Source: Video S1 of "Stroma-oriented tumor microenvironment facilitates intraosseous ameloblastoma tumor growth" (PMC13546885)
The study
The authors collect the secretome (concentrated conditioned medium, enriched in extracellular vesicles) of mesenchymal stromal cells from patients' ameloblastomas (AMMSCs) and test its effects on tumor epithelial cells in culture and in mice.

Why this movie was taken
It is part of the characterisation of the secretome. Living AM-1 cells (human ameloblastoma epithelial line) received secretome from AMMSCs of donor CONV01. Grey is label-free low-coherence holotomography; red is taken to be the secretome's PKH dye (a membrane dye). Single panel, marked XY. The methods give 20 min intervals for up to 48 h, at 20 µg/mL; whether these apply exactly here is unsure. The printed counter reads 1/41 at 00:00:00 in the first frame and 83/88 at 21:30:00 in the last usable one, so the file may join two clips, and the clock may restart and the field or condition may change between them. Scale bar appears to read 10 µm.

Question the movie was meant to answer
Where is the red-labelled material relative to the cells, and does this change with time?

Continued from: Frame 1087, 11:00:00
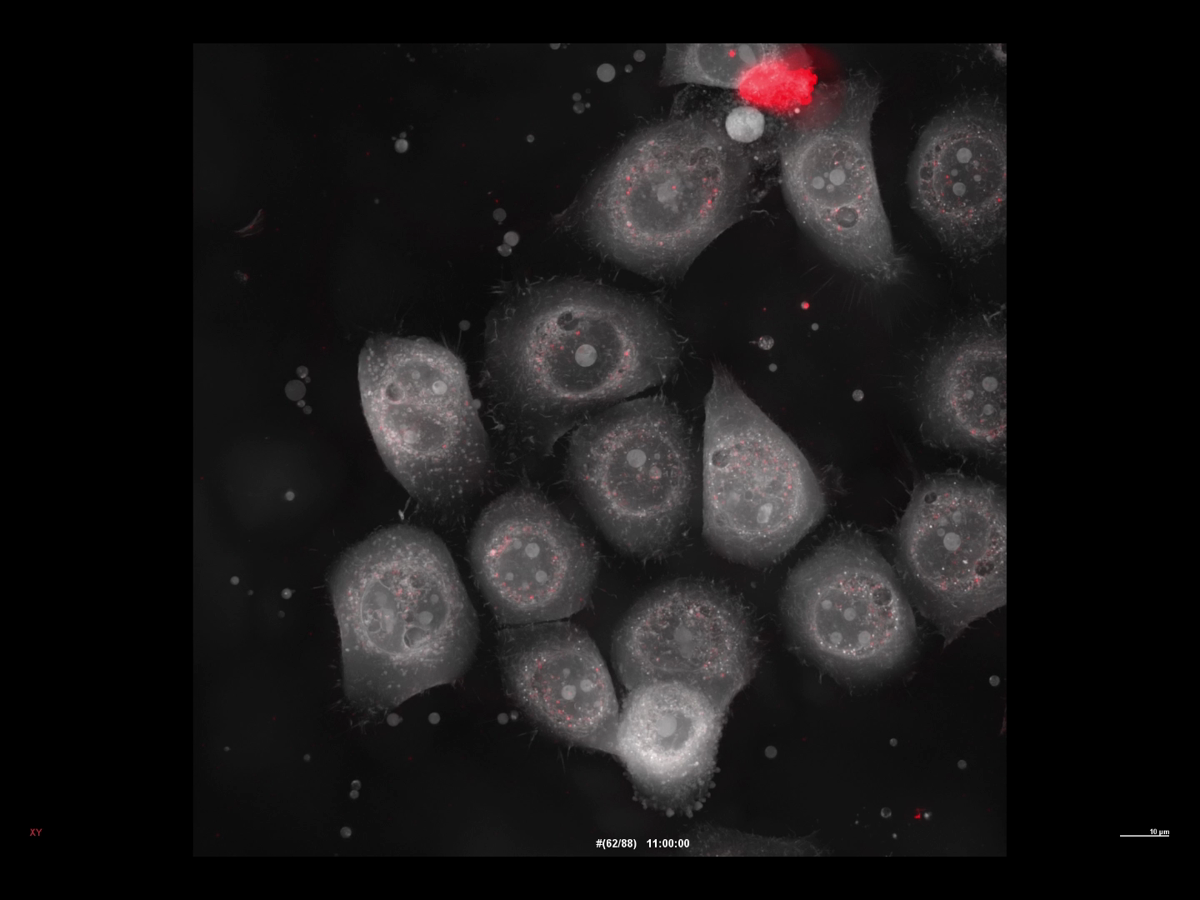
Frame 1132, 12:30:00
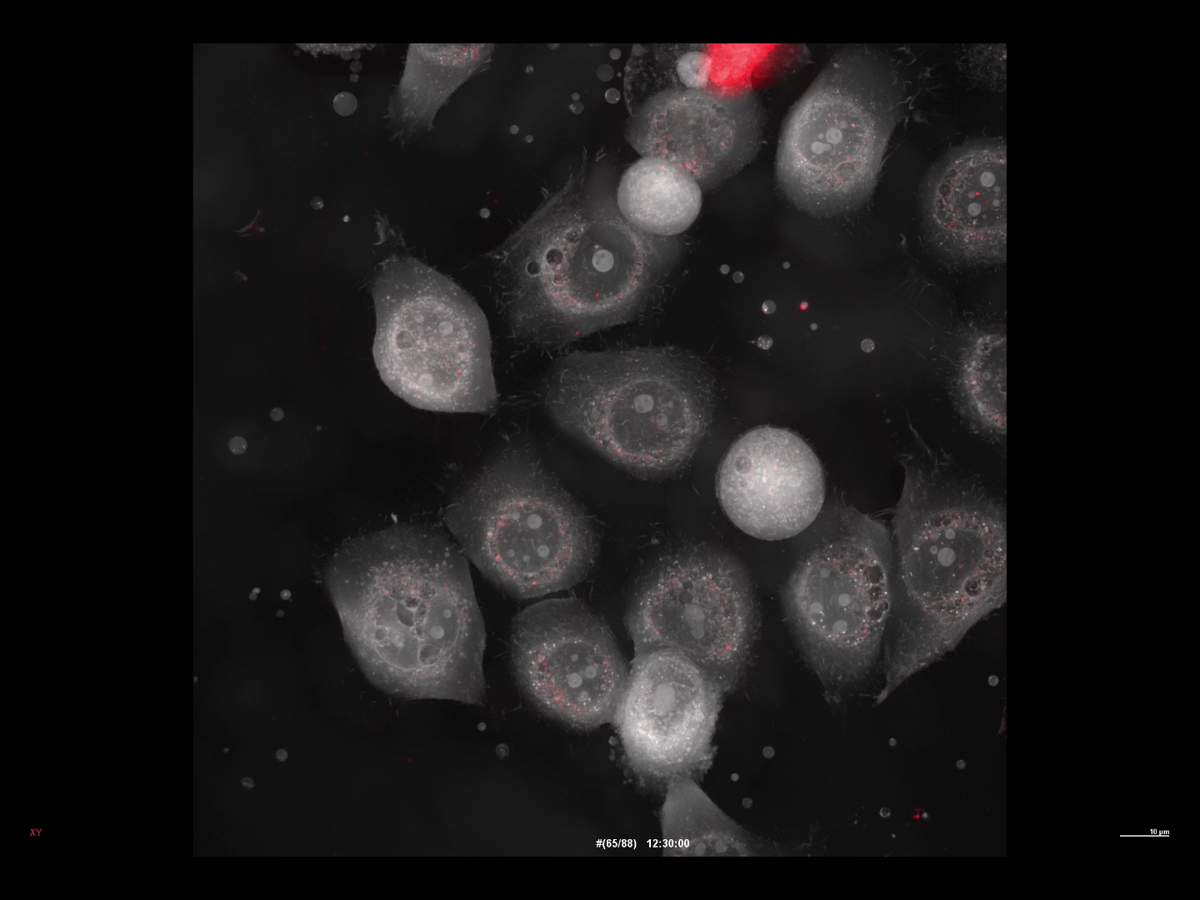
Two more AM-1 cells round up, and one has probably divided. The vacuolated cell beside the ghost's condensed nucleus retracts by 11:30, becomes a sphere about 23 µm wide at 12:00, and at 12:30 a dense round cell of about 17 µm sits against a flatter one. Their sizes suit sisters spreading at different speeds, although the flatter cell could have crawled in. Labelled puncta stay clustered in the 12:00 sphere and are clear in the flatter cell but scarcely seen in the dense one; endosomes may have been shared unequally, or the dense cell lies at another depth. The central pointed cell turns from triangular to spherical between 12:00 and 12:30, probably entering mitosis, though no chromosomes are resolved.

Vacuoles multiply beside the nuclei of the one-nucleolus cell and the left-hand cell of the lower-right pair, with puncta packed around them. That fits active endocytic remodelling, without proving vesicle uptake.

The deposit shifts again with the ghost's nucleus, whereas the bright labelled sphere stays fixed in the cell-free gap, so it is probably stuck to the substrate.

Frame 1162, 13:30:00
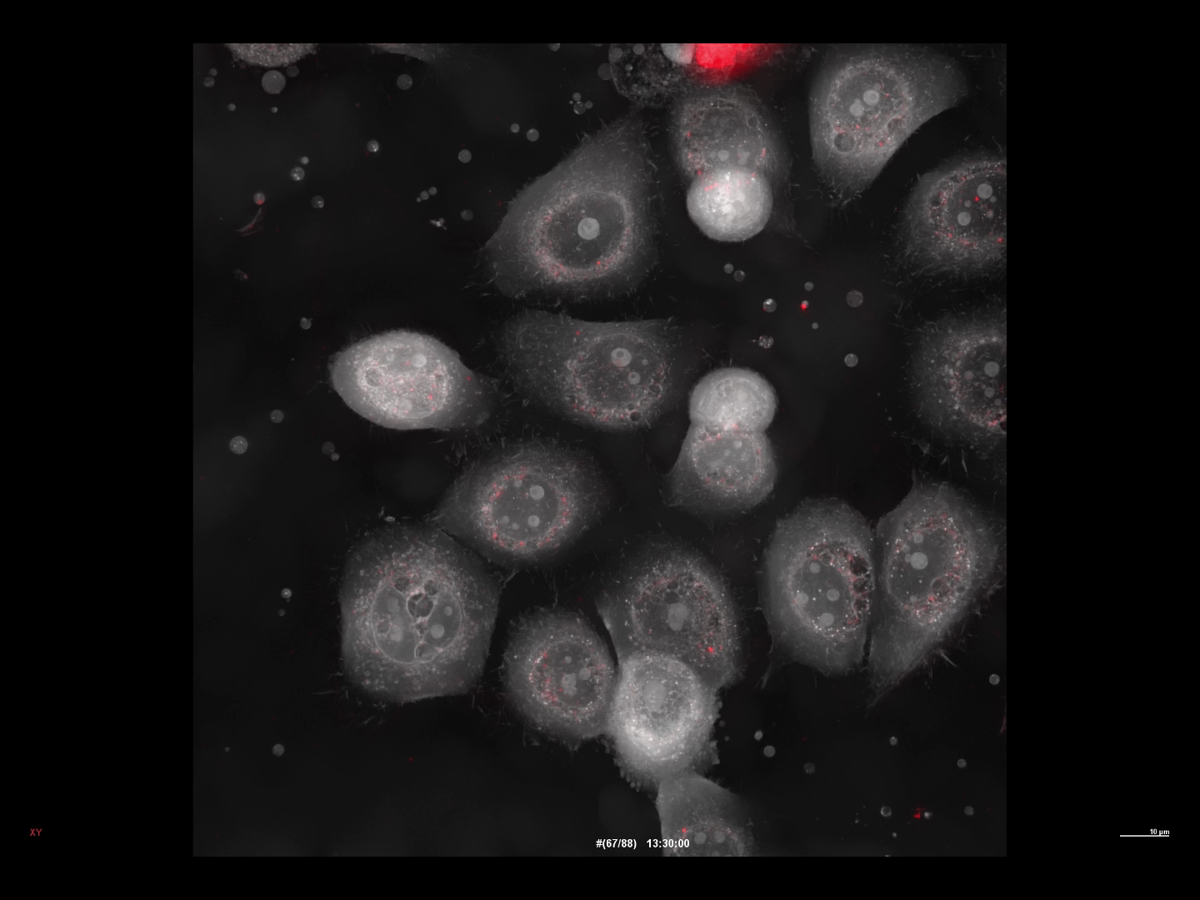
The central AM-1 cell has divided, confirming the mitosis suspected at 12:30. By 13:00 the sphere is two rounded daughters, one already drawing out a pointed tip; by 13:30 that daughter is flatter, with a nucleus and nucleoli, while its sister stays dense. Such uneven re-spreading also strengthens the case that the cells beside the ghost are sisters. There the dense cell overlaps its partner at 13:00 and lies below it at 13:30, with nucleolus-like bodies emerging, so it is probably loosely attached and returning to interphase.

In the cell with one large nucleolus, the prominent vacuoles shrink or disappear by 13:00 as it moves away from that pair, probably through fusion or fluid loss. Its labelled puncta remain around the nucleus. Puncta also appear in the flattening central daughter, consistent with inherited endosomes. Neither cell shows clear net accumulation.

The cell at the left compacts and swings its long axis sideways; its nucleoli persist, so it is not visibly in mitosis. The labelled sphere in the gap remains fixed outside the cells.

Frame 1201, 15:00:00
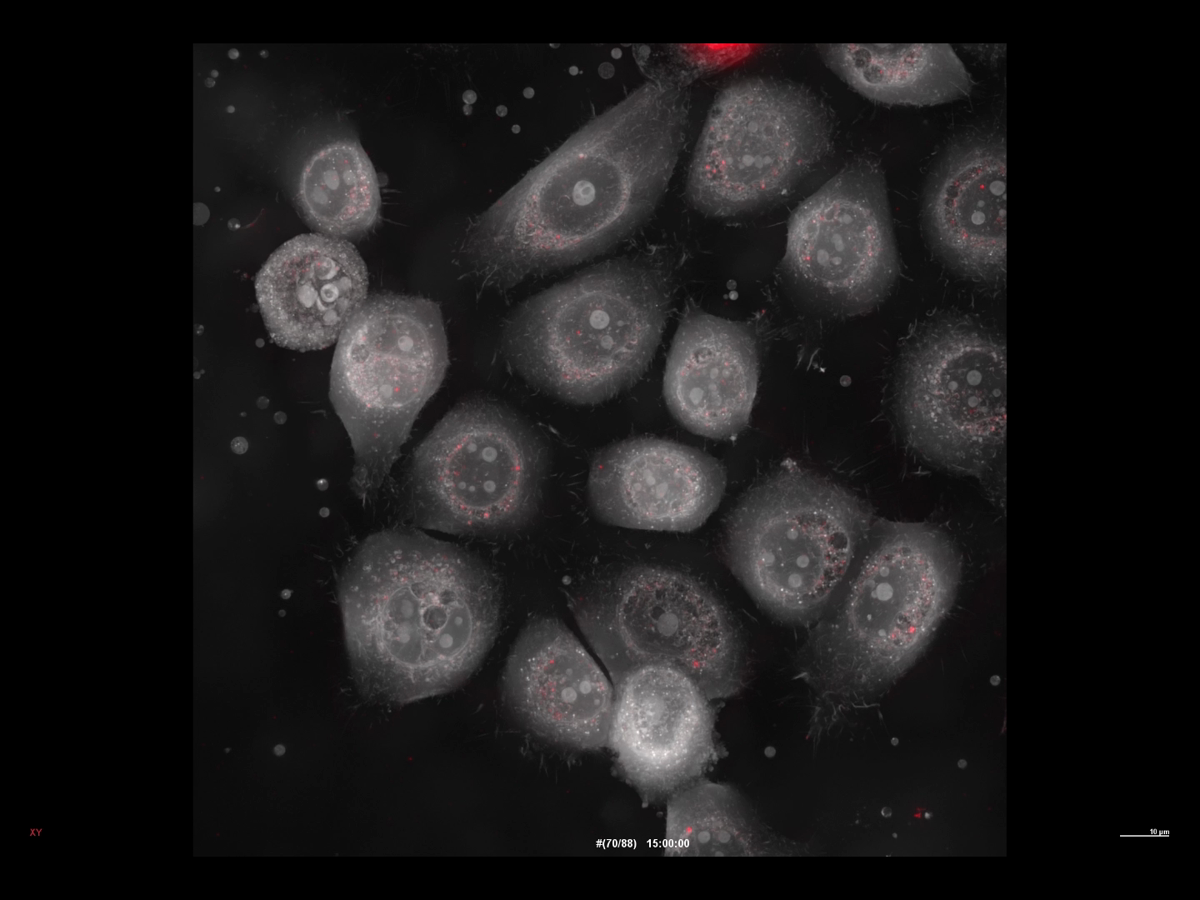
Both pairs of new AM-1 sisters complete their return to interphase. The late central sister is still a sphere at 14:00, but by 14:30 it has flattened with a visible nucleus. The dense cell beside the ghost also stays round until 14:00, then spreads and moves about 20 µm from its partner by 14:30, probably as integrin adhesions and actin protrusion recover. It now shows perinuclear puncta, so depth or rounding probably hid them earlier, and my suggestion of unequal endosome sharing weakens.

As that cell spreads over or beside the labelled sphere, the sphere disappears. Displacement, masking or engulfment could explain this; no comparably bright spot appears inside the cell.

The one-nucleolus cell elongates, with puncta concentrated on one side of its nucleus, as expected if endosomes redistribute with polarity. By 14:00 two cells have arrived at the upper left, an elongated one seen earlier at the top edge and a round, granular one with dense, ring-like bodies, possibly dying; by 14:30 they touch the binucleate cell that once carried the small clump. Perinuclear label rises only slightly, if at all.

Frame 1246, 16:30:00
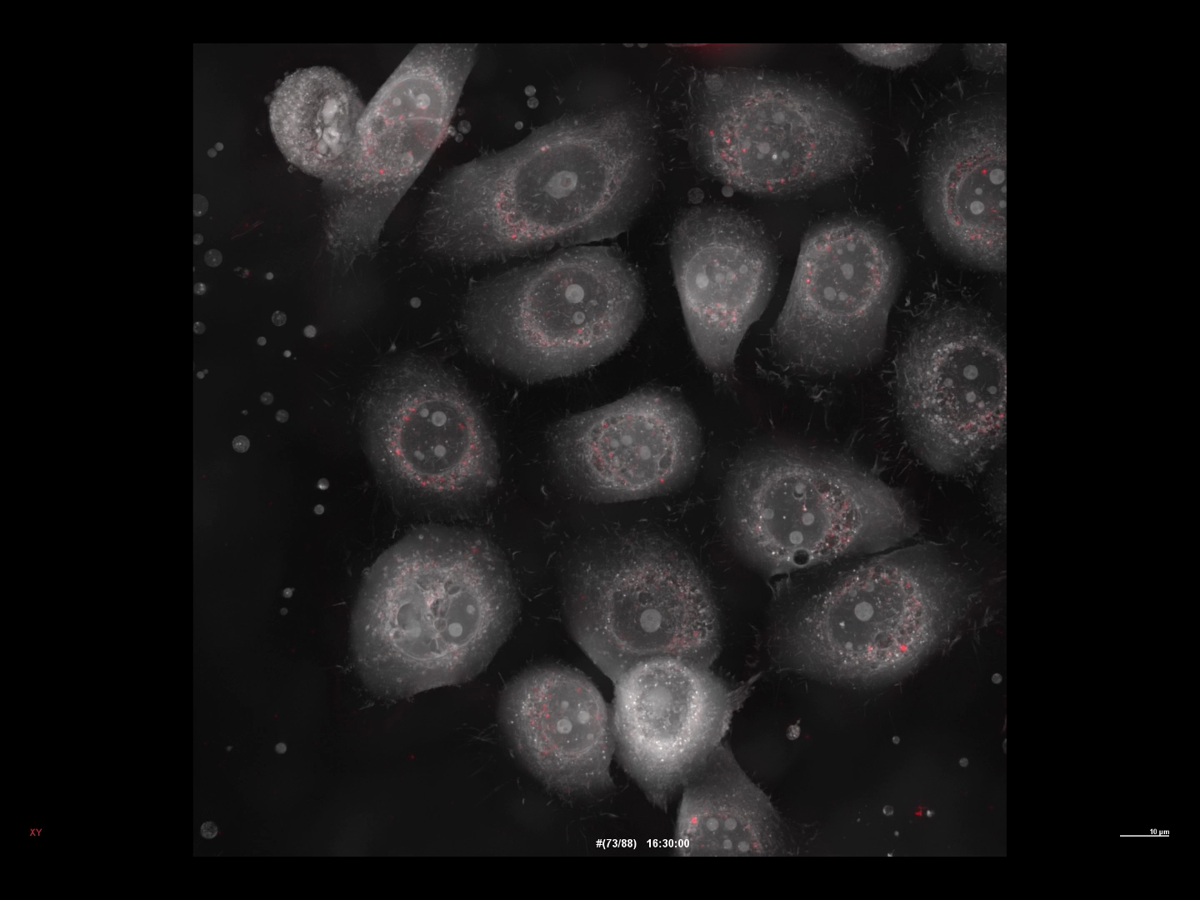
The AM-1 cells are migrating in fast, persistent bursts. The tailed cell at the left withdraws its lower tail by 15:30, its body then travels roughly 30 µm upward by 16:00, and a new tail trails behind it at 16:30; rear release under actomyosin tension would produce this sequence. The granular round cell travels with it while substrate debris stays put, so it is probably adherent and being dragged. The upper central sister compacts by 16:00, then re-spreads with a pointed tail and visible nucleoli at 16:30, which suggests migration rather than another mitosis.

In the left-hand cell of the lower-right pair, a vacuole enlarges beside the nucleus at 15:30–16:00 and is smaller at 16:30, consistent with endocytic fusion and fluid loss. Labelled puncta crowd the vacuole-rich side, and elsewhere still line nuclear rims. Judged against a speck fixed on the substrate, label over cells is modestly higher at 16:00–16:30 than an hour or two earlier. That fits a perinuclear endosomal pool that slowly fills while cells reorient. The large deposit has nearly left the field, while a substrate-bound speck outside the cells remains fixed.

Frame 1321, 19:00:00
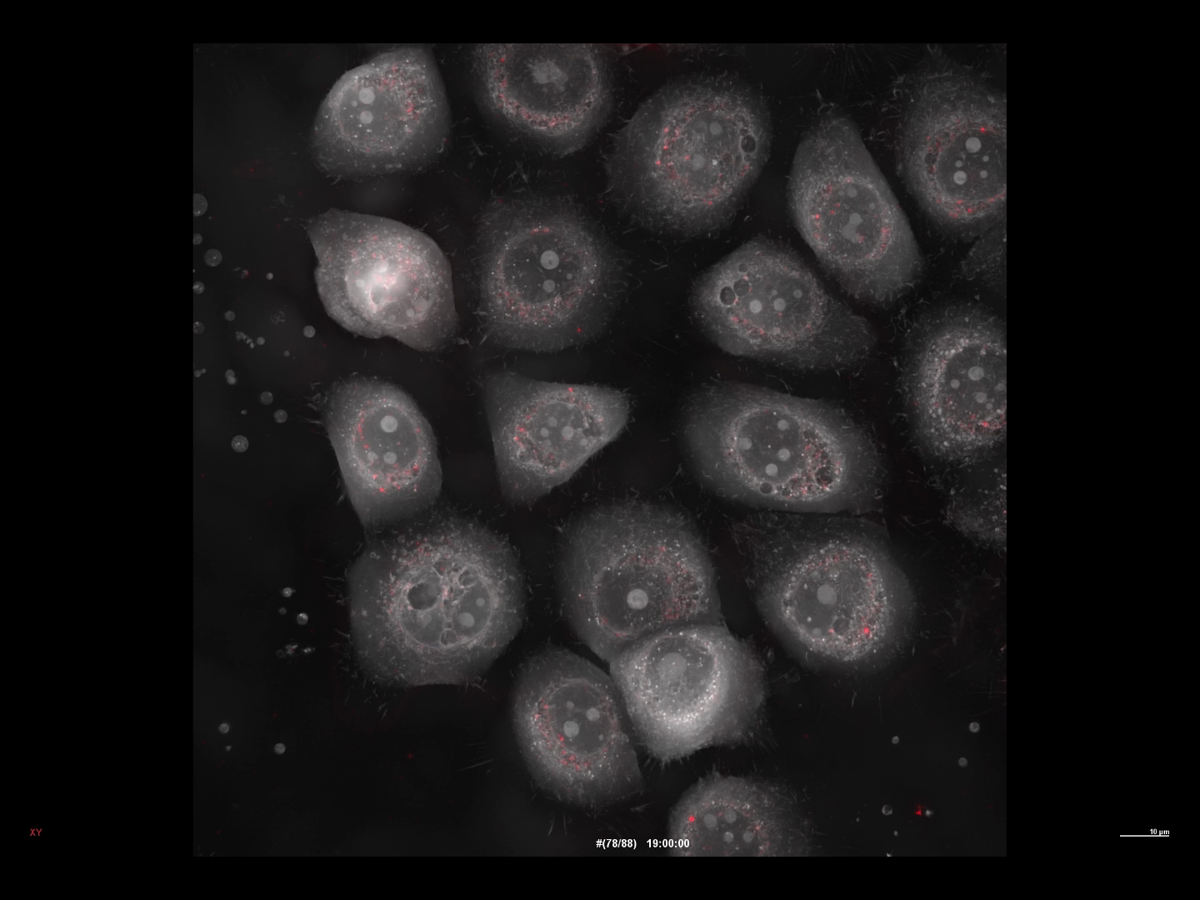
The AM-1 cells keep repolarising, and their labelled puncta redistribute with them. The one-nucleolus cell moves its nucleus about 20 µm upward, with its puncta now mostly on the trailing side. The four-nucleolus cell at the left draws out a lower tail as puncta gather below its nucleus; two of its upper nucleoli touch, look lobed at 18:30 and form one larger sphere by 19:00, clearer support for liquid-like fusion.

Low-index vacuoles enlarge or appear beside several nuclei, notably in the small central cell and the upper central sister. In the left-hand cell of the lower-right pair, they cluster with puncta, while its partner's bright spot moves with the nucleus. This strengthens the case for endosomes, still without clear net accumulation.

At the upper left, the tailed cell rounds by 17:30 and elongates over the granular one by 18:30. At 19:00 a flat cell lies above a dense one with a bright, labelled centre. Division, a newcomer, or overlap with or engulfment of the granular cell are all possible; identities are lost between time points.

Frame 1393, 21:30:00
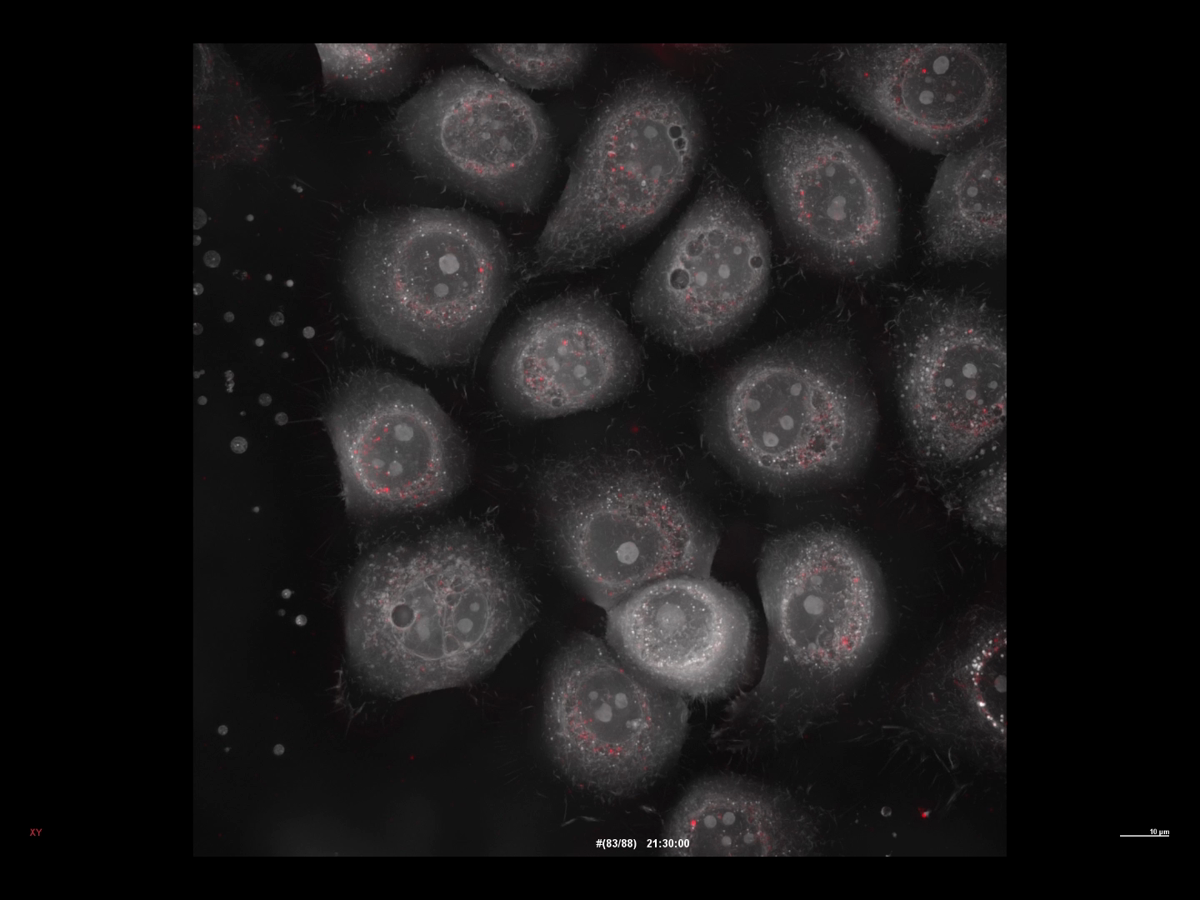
The AM-1 cells go on migrating while their perinuclear organelle pool reorients with them. The cell beside the former tailed pair draws out an upper tip by 19:30, retracts it, then elongates sideways at 21:00 and ends about 20 µm to the left. The four-nucleolus cell withdraws its tail by 20:30, and its puncta pass from below the nucleus along its side.

The granular body re-emerges with its ring-like contents beside the spread cell at 19:30, so overlap now explains the bright centre at 19:00 better than division or digestion.

Vacuoles increase around one upper-central nucleus after 20:30, but shrink in the left-hand cell of the lower-right pair, consistent with continuing endocytic turnover. Its partner's bright spot still keeps its place beside the nucleus, whereas an extracellular speck stays on the substrate.

Thus label that began mostly outside is now perinuclear in most cells, though unevenly, and measured against that fixed speck it stands at roughly 1.4 times its level in the first two hours after the clock restart. Endosomal uptake is the likeliest reading, but XY alone, and PKH's possible transfer between membranes, leave vesicle internalisation unproven.

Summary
AM-1 tumor epithelial cells crawl by extending fronts and retracting tails, probably through actin protrusion and actomyosin contraction, while their perinuclear vacuoles and vesicles continually remodel. At the first 00:00 labelled material lay mostly outside; within two hours fine puncta gathered over the cells, and two cells entered mitosis by 01:54. After the clock restart, following an unrecorded gap, the same group carried perinuclear puncta. One cell divided at 00:04–00:08, the cell by the large deposit at about 01:12–01:24, one between 05:30 and 06:30, and the central cell at 12:30–13:00; a further pair probably formed around 12:30. Division stopped neither migration nor the puncta, which daughters also carried. One cell was already swollen and dying at the restart. The large deposit was left behind by cells and shifted with the dying cell's remains, so it probably adhered externally. The small clump began outside a cell's margin, then kept its place beside that cell's vacuole, several micrometres inside the outline, until it dispersed at about 09:30; attachment or engulfment are both possible. At 21:30 puncta lay around or to one side of most nuclei, as an endosomal pool would.

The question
The movie answers largely, but not for location inside the cell. Label starts as drifting specks and a deposit outside. The clearest change comes early: a typical cell shows about 3 puncta in the first minutes, 9 by 00:30–00:42 and 14 by 01:21–01:54, while bare substrate shows no comparable rise; after the restart it goes from about 15 to 20 within the first hour or so. From 01:56 to 06:30 label mostly reads dimmer and at 07:00 brighter again, but a speck fixed on the substrate changes with it, so these steps are display or acquisition changes. Judged against that speck, label per cell does not rise until about 09:30, even dipping somewhat, then grows to roughly 1.4 times its early post-restart level by 16:00–21:30. That late estimate rests on one reference speck and on a changing set of cells. Puncta that follow nuclei for hours favour endosomal uptake. XY alone cannot prove they are internal. PKH also forms vesicle-free particles that cells take up (PMC7293335), and proteins and lipoproteins can carry lipophilic dyes into cells (PMC5699187). No dye-only or untreated control is shown.

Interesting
1. Low-index vacuoles appear, seem to fuse and shrink beside nuclei (for example 09:30–11:00), often among puncta but without obvious label themselves. They could be macropinosomes or swollen endosomes, possibly enlarged by treatment, though some were present at the first time point. I am confident of the turnover, unsure of identity and cause. Fluid-phase dextran, Rab5/LAMP1 reporters, macropinocytosis inhibitors and untreated cells would test this.

2. Touching nucleoli become single rounded bodies, passing through a lobed stage at 18:30–19:00. This suggests liquid-like coalescence, which in other human cells can take hours to round up (PMC6879204); it is moderately supported because overlap in depth is possible. Z-stacks with labelled NPM1 or fibrillarin would decide.

3. Sisters re-spread at very different speeds. In the pair by the deposit, one daughter was flat by 02:00 but the other stayed a dense sphere until about 08:00, pinned between the deposit and the dying cell. Mechanical hindrance or low adhesion could explain this; it is one clear case, though two later pairs also spread unevenly over about an hour. Tracking many divisions with an adhesion reporter, with and without secretome, would test it.

4. The compact, knobbed cell keeps its nucleus without visibly dividing through the early hours; what appears to be the same cell carries little visible label at 21:30, beside well-labelled neighbours. Stress or low endocytic activity could explain this, or its density or depth could hide label. Confidence is low: it is one cell. Single-cell tracking with viability and caspase reporters, plus 3D label quantification, would test it.

